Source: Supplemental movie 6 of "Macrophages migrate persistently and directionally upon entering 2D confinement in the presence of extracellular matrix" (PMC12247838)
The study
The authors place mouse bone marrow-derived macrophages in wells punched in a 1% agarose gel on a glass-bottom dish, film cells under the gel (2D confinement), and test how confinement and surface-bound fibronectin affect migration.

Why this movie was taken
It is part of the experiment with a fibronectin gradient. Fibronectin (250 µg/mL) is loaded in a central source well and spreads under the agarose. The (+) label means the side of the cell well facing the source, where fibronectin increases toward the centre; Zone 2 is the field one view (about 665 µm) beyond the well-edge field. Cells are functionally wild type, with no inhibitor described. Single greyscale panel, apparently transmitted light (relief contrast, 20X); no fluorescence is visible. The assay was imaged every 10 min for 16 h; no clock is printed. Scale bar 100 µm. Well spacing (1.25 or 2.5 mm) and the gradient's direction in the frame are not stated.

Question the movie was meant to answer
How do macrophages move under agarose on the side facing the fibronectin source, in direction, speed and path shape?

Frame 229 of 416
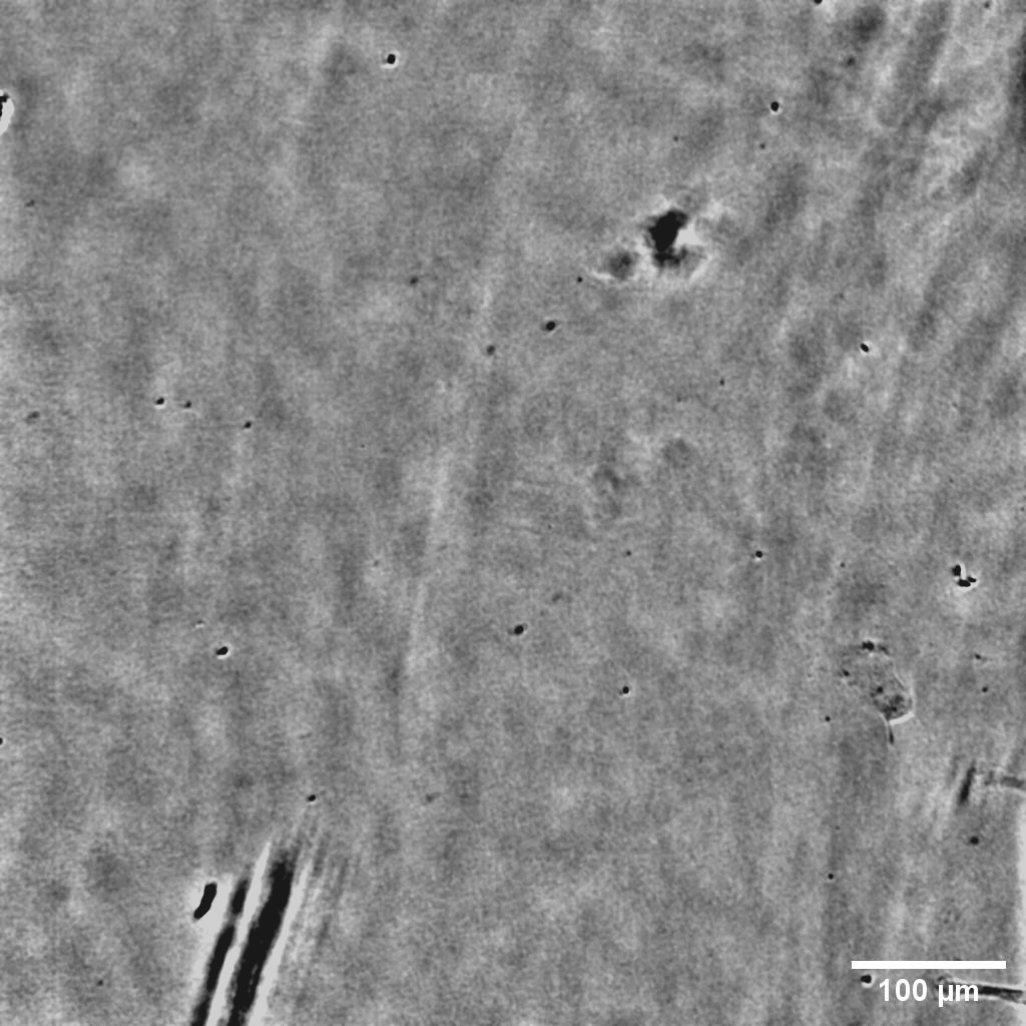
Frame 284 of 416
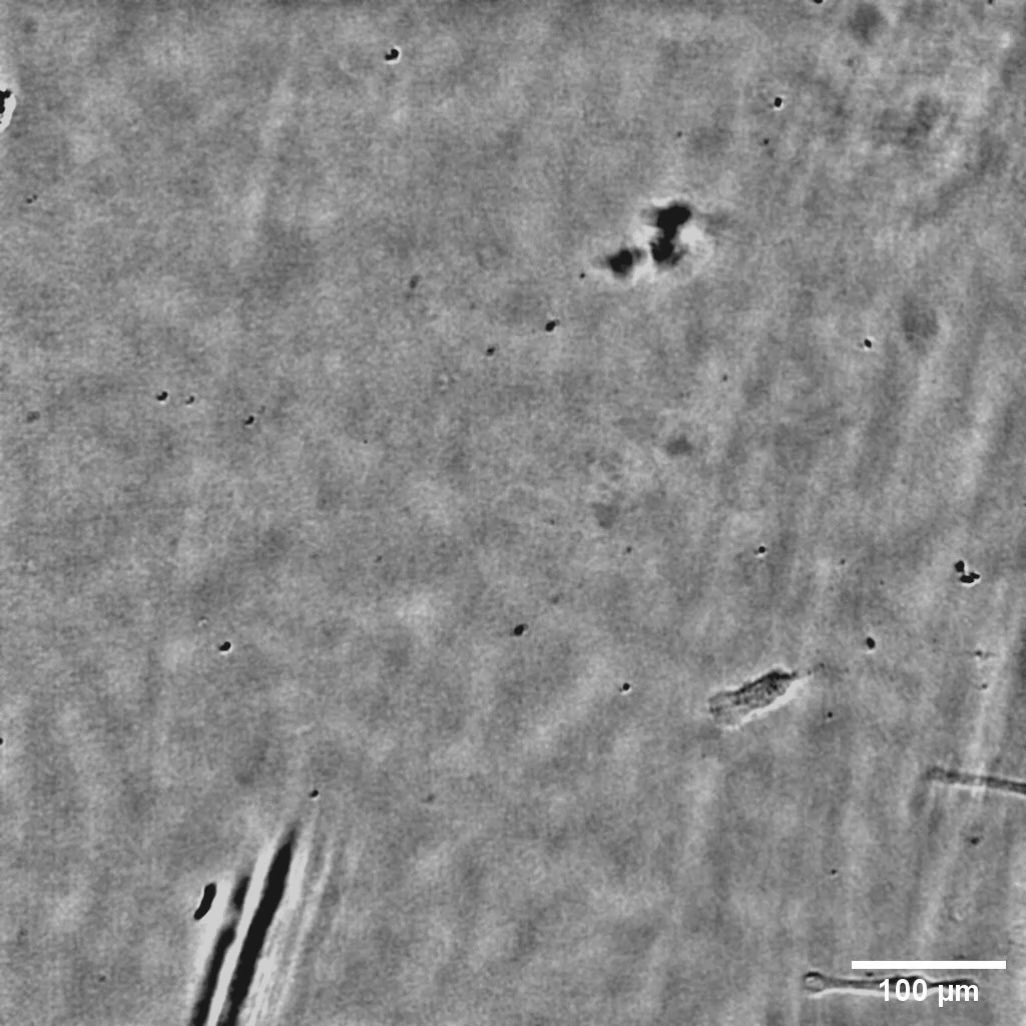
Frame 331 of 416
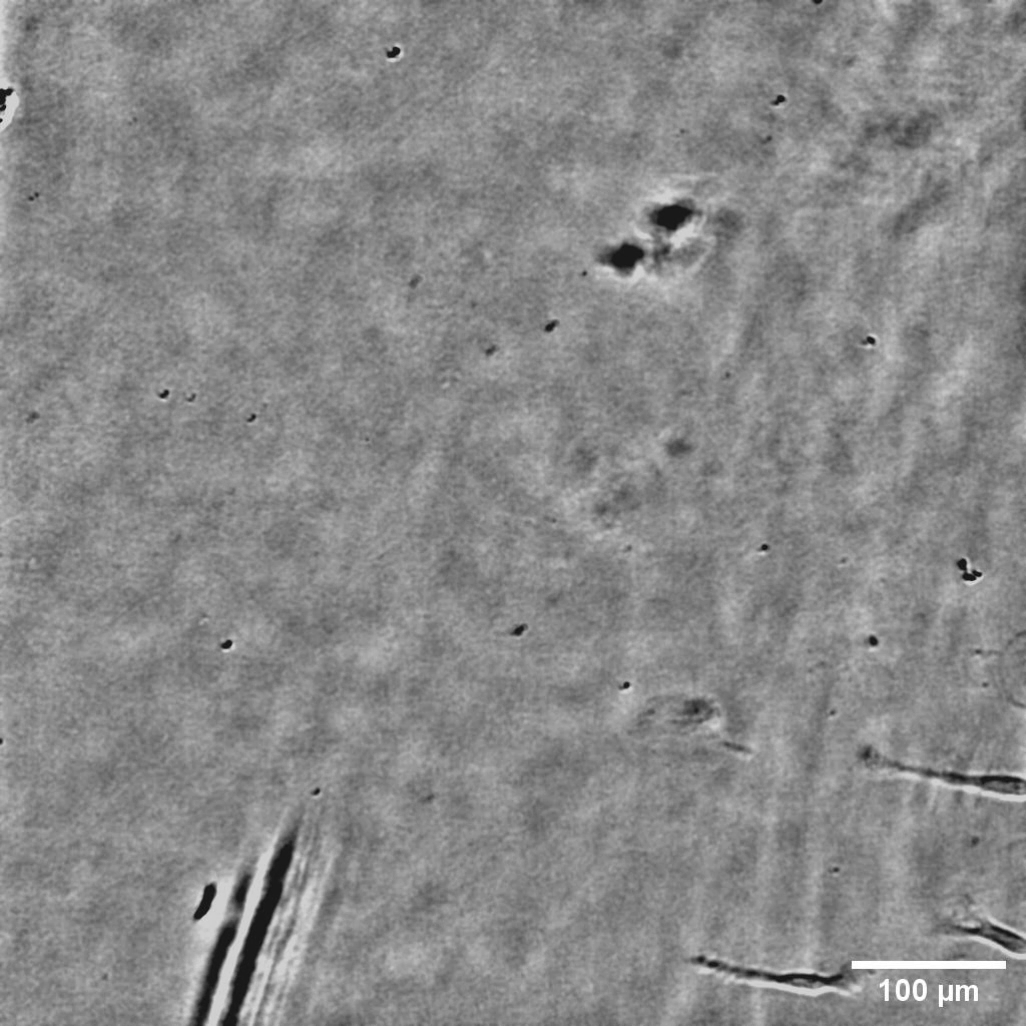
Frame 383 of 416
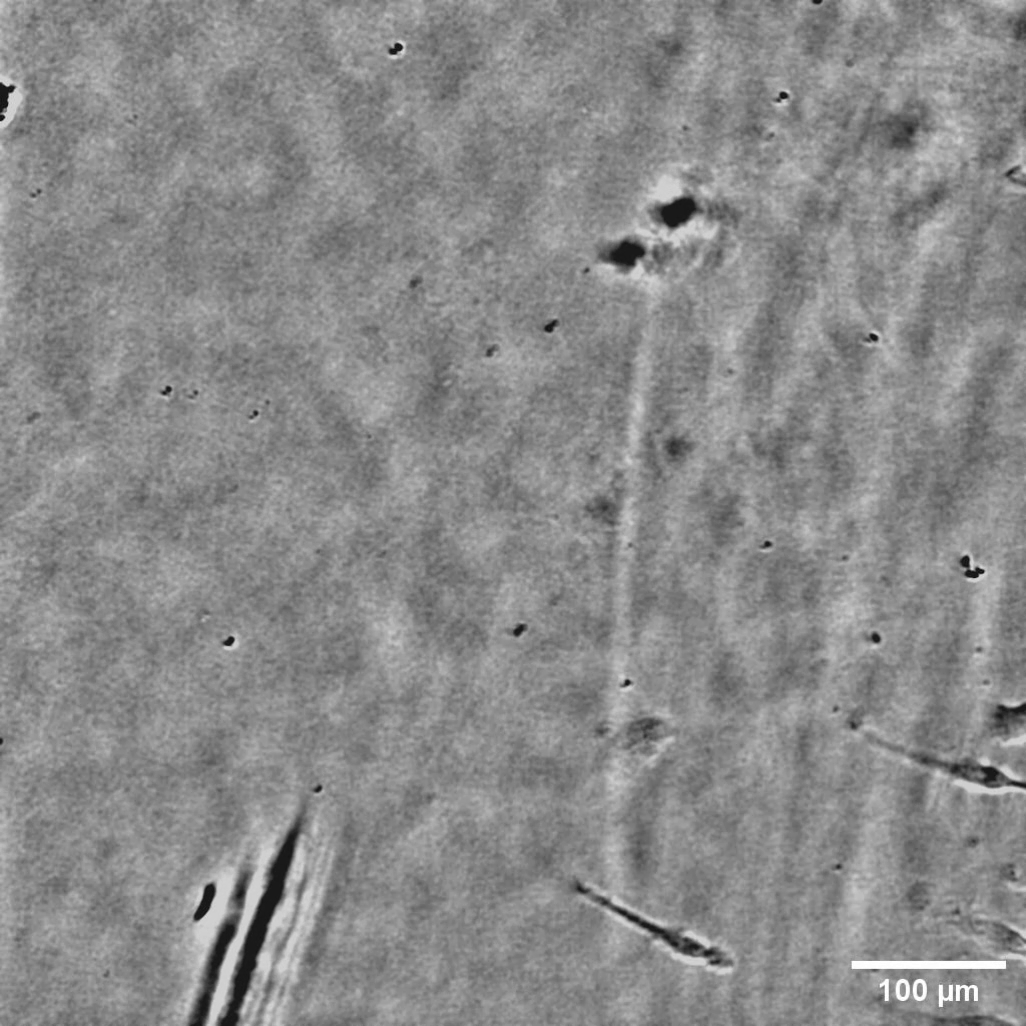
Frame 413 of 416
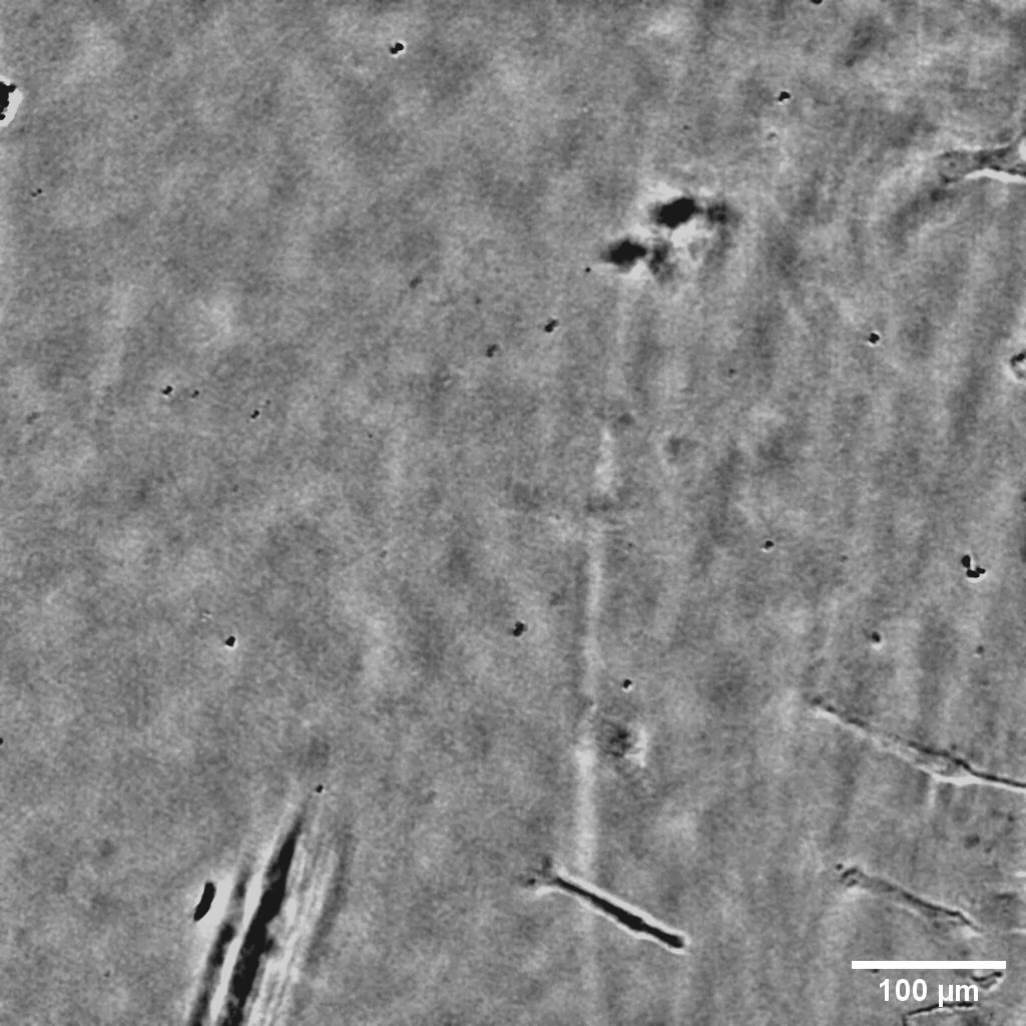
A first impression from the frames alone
Two separate slender macrophages turn the same way over the same interval. Frames: up to about frame 331 both cells lie nearly straight inward (by eye, within about 5-12 degrees). By frames 354-377 both lean the same way, about 18-28 degrees, and a third slender cell takes the same slant by frame 413. The notes record the final parallel alignment, but not that the first two turned over roughly the same 1-2 h while not touching. A fixed fibronectin gradient or radial dispersal would set a heading from the start. A shared turn at one time instead points to a cue that changes with time, such as gel strain or a new crease (inference). The new slant is roughly perpendicular to the gel crease and bands. With only two or three cells, coincidence is possible.

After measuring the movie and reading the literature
Two macrophages bend together; a third does not
Two slender immune cells crawling under a gel began bending the same way within about 10-20 minutes of each other, but a third slender cell swung the opposite way at that time, so a signal shared across the field is not supported and ordinary independent steering is the likelier account.

The test that matters most came out against a shared cue: of three slender cells measurable as the turn began, two bent up-left and one swung the other way. Gel strain and fibronectin direction, which a causal claim would need, could not be measured.

The movie has 97 distinct images, 10 min apart. The bottom cell (A) stays within 3° of horizontal until f313, reaches 20° at f357 and settles near 24°. The right-hand cell (B) goes from 6-7° at f306-313 to 18° at f357 and 22° at f387. In both the tip bends first, at about f319-323, and the body follows (independent fit for A). The onset match of 10-20 min is real and earlier than stated. The tips were 178 µm apart, so this is not one bend point, and drift is only a few pixels.

Cell C, between them in height at the right edge, did not join at f413 as first reported. It entered tilted 22-28° at f301-310, fell to 4° at f344 and 2° at f357 while A and B rose, and was back at 27° by f387. Its visible part is short and faint, and its later return runs in the same sense as B, so it is good but not perfect counter-evidence. Cell E flattened from 17° to 8° (f357-370), and a broad neighbour kept moving down-left.

The gel shows no trigger. Two speck planes slide past each other by 23 µm over the film, smoothly and almost not at all around f301-327. Band orientation has no clear step but is noisy. A bright line above A appears only after turning began.

Matched turns are ordinary at the size that B shows, about 7° per hour. In movies 1, 3, 7 and 8, among 106 pair-windows with at least one cell turning 6° or more, 11 match in sense and 18 oppose; 9 of 38 pairs match at some time. Signed turns are uncorrelated. Against this, at 10° only 1 of 59 windows matches, the onset match is tighter than the one-hour window, and the detector follows B poorly and misses C.

I favour independent steering with a chance match (about 70%); cause is untested. An oblique fibronectin direction could explain the final slant but not the timing. The nearest paper is the source itself: Fig. 2D shows curved (+) tracks at a common origin, and neither the text read nor the six supplement pages gives turn timing. What remains as new is one matched pair in one movie, which does not establish a new behaviour.

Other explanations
1) A field-wide cue changing at about f319 (gel strain or crease): about 8%. For: near-simultaneous fronts 178 µm apart; two moving speck planes do slide against each other by about 35 px (23 µm) over the movie. Against: C and E do not follow; relative motion decays smoothly and is almost nil at f301-327, then under 1 px by f353 (its small reversal in y near f310-327 is within about 0.5 px); no clear step in band orientation (lower window 7-13° at f301-327, one low-coherence 26° at f340, 8-15° after). The right-hand window is also noisy (-3.5° f313, 14° f327, 18° f340, coherence 0.08-0.20), so a modest local change is not excluded. The bright line above A appears about f366-377, after onset. Which plane is glass is unknown, and strain within the gel was not mapped.
2) Correction toward an oblique fibronectin direction: about 14%. For: A, B and finally C sit at 20-25° up-left. Against: C left that heading as A and B took it up; broad cell went down-left; gradient direction not stated. Explains final slant, not timing. Not testable here.
3) Local mechanical or secreted interaction among A, B and C: about 6%. For: C lies between A and B in height. Against: no contact seen; no pair correlation elsewhere. Not directly tested.
4) Drift or repeated/spliced frames: rejected. The remaining few percent is unassigned.

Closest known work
PMC12247838 (opened) and PMC12264731, its published version (opened by word search): nearest. Same assay; curved (+) tracks in Fig. 2D and (-) cells re-orienting toward fibronectin. Differs: no timing between cells. What is left is one matched pair, without a shown common cause.
PMC6396918 (opened by passages): keratocyte pairs on soft gelatin turn before touching, explained by substrate elasticity. Same: turning without contact. Differs: those cells approach and turn away from each other; here two cells 178 µm apart bend in parallel with no shown interaction.
Three searches returned no paper on synchronous turning of separated macrophages under agarose; this is a limited search.

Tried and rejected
Needed tests. Run: angle traces of every slender cell (went against a shared cue, C opposite); same-place turning (rejected, 178 µm apart); speck creep around onset (no event); band orientation (no clear step, weak); drift and repeated frames (not the cause); turning null in other movies. Cannot be run: gel strain map, fibronectin direction in frame, neighbouring fields of this dish, repeat dishes. Corrected: my first null used 10° per hour, which B's chord never reaches; repeated at 6°. Failed: automatic angle for B after f361; first null script.

